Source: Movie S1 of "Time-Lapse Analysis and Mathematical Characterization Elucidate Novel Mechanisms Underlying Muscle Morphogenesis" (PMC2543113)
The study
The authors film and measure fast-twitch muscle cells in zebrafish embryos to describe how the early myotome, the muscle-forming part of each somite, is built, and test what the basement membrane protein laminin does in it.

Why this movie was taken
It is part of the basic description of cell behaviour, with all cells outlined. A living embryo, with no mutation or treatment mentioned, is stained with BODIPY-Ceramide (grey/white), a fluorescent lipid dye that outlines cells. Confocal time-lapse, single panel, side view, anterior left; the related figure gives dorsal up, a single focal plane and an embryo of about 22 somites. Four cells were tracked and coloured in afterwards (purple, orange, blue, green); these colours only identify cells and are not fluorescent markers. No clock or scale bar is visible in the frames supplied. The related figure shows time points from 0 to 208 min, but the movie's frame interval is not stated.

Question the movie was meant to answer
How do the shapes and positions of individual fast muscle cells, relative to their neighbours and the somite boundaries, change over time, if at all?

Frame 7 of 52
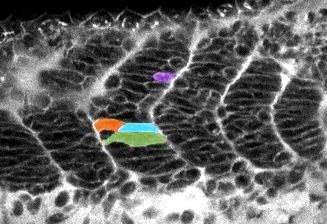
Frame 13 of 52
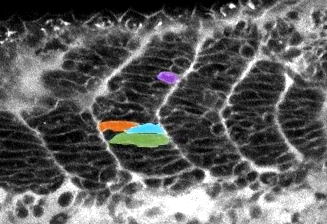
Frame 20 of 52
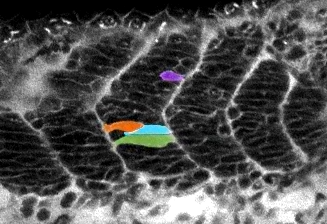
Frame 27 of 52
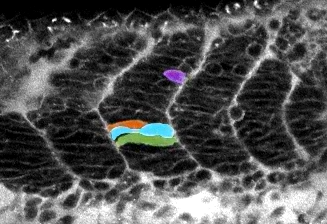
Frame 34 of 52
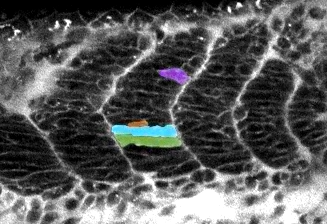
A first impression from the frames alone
The abrupt boundary crossing may include takeover of, or fusion with, an untracked wedge cell. Seen: a dark wedge sits on the anterior boundary between the anterior row-mate and the ventral cell in most frames up to 21. The posterior cell extends a thin tongue under its neighbour in frames 20-21. By frame 22 the tongue reaches the boundary, the wedge is gone as a separate profile, and the crossing cell and anterior cell fill its place. Inference: four routes fit, namely true protrusion that displaced a neighbour, a far end of the same cell coming into focus, a changed outline assignment, or membrane merger. Fast precursors are known to fuse into multinucleate fibres, so a jump in length that coincides with loss of a neighbour deserves a fusion test. Fusion is not shown here.

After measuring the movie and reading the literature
Young muscle cell slips past; fusion not shown
As one young zebrafish muscle cell pushes a thin finger to the front edge of its segment, a small unlabelled cell profile in its path disappears from view within four minutes; this single, painted-over optical slice cannot tell whether that neighbour was pushed aside, moved out of view or fused, but fusion is the least supported of these.

The fate of the vanished neighbour cannot be tested here: the movie is one focal plane without a nuclear label, and paint covers the site from frame 22 in the movie and in all Figure 1 panels. What follows concerns one event in one embryo.

A zebrafish fast muscle cell must stretch between two somite boundaries through packed tissue. Here the blue cell pushes a thin tongue between an orange and a green neighbour. The first reader saw that an untracked dark wedge on the anterior boundary vanishes as the tongue arrives, and asked about fusion. The observation holds. The wedge has the darkness of a cell interior, measures 19-89 px in frames 10-21, and is gone at frame 22, between 80 and 84 min. No focus step coincides.

I favour displacement, depth overlap or redrawn outlines together at about 75%. In both frames before the loss the tongue lies beside the wedge, and an equally long step of its tip, from frame 19 to 20, cost the wedge nothing. Comparing five-frame means, blue gains 148 px while orange loses 107, the wedge 56 and green none, so roughly two thirds of the gain comes from a cell that survives. Later the orange profile falls to 111 px and recovers to 323 as blue rises and falls: losing a profile is not losing a cell.

Evidence the other way: the wedge's loss, unlike orange's, lasts; the orange swap is flanked by sharpness steps, so it is an imperfect control; and in the single interval of loss blue gains 92 px, close to wedge size, though frame-to-frame jitter reaches 132 px. Fusion stays at about 8%. It is not favoured because the paper found no multinucleate cell among more than 100 elongating and 108 irregular spanning cells, and mutants lacking Jamb, Jamc, Myogenin or Myomixer still elongate. These show that fusion is unnecessary and rare at this stage, not that it was absent here.

One comparable BODIPY movie shows another abrupt crossing, without evident loss of a neighbour. The paper reports this very crossing as intercalation and models elongation as protrusion then filling. It pictures, but does not discuss, the wedge's loss; that is all that is left as new. A rapid z-stack with membrane and nuclear labels, as already done in this tissue, would settle it.

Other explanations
These overlap; the first is separate.
Fusion of blue with the wedge cell (about 8%). For: abrupt lasting loss at contact; f21-22 area gain close to wedge size; mymx rises at S7-S12. Against: 0 of >100 elongating and 0 of 108 irregular spanning cells multinucleate; jamb/jamc, myog and mymx mutants still elongate, which shows fusion is not required, not that it was absent here. No direct evidence.
Wedge is the far end of blue rising into the plane (about 10%). For: spanning cells are irregular in depth (Fig. 4C, Movie s005). Against: a rim lies between tongue tip and wedge at f20-21, though it may be painted.
Changed outline assignment alone (part of the 75%). For: wedge flicker 66-19-89 px; unpainted gaps elsewhere (f14, f27). Against: the tongue develops over two frames.
Death or extrusion of the wedge (about 3%): no debris seen, but the site is painted.
Global drift or refocus (under 3%): no step at f21-22. Local depth change is not excluded.

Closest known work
Nearest: PMC2543113 (source, opened): same cell and event, described as intercalation by a thin protrusion. Left as new: only the uncommented disappearance of the wedge, whose cause is untested.
PMC3236736 (passages opened): jamb/jamc mutants elongate without fusion; in its model, others fuse to fully elongated myocytes. Genetic, no equivalent movie.
PMC6185967 (passages opened): myog mutants elongate with most fusion lost.
PMC12755067 (passages opened): mymx mutants elongate; mymx rises S7-S12, with the most fusion events reported at S10-S14; z-stacks every 3 min with nuclear and membrane labels, the kind of test needed here. It cites Mendieta-Serrano 2022 for live fusion events; my searches did not return that paper and I did not open it.

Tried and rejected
Hidden membrane: red and minimum-channel profiles show no clear transverse line, but the tongue is 2-6 px thick and painted rims contaminate it, with no positive control, so this does not count. Overlay noise 4.7-8.1 against 8.1-8.6 outside: raw image not recoverable. Automatic tip tracking failed at f21. Strip-area test depended on which columns carried all labels. My earlier claims that blue gained 222 px against 60, and that green shrank, rested on single noisy frames; five-frame means replace them: +148 px, green unchanged. Refocus: no step at f21-22. In s003, red-cell length jumps are segmentation noise; only the green step was accepted, after viewing.

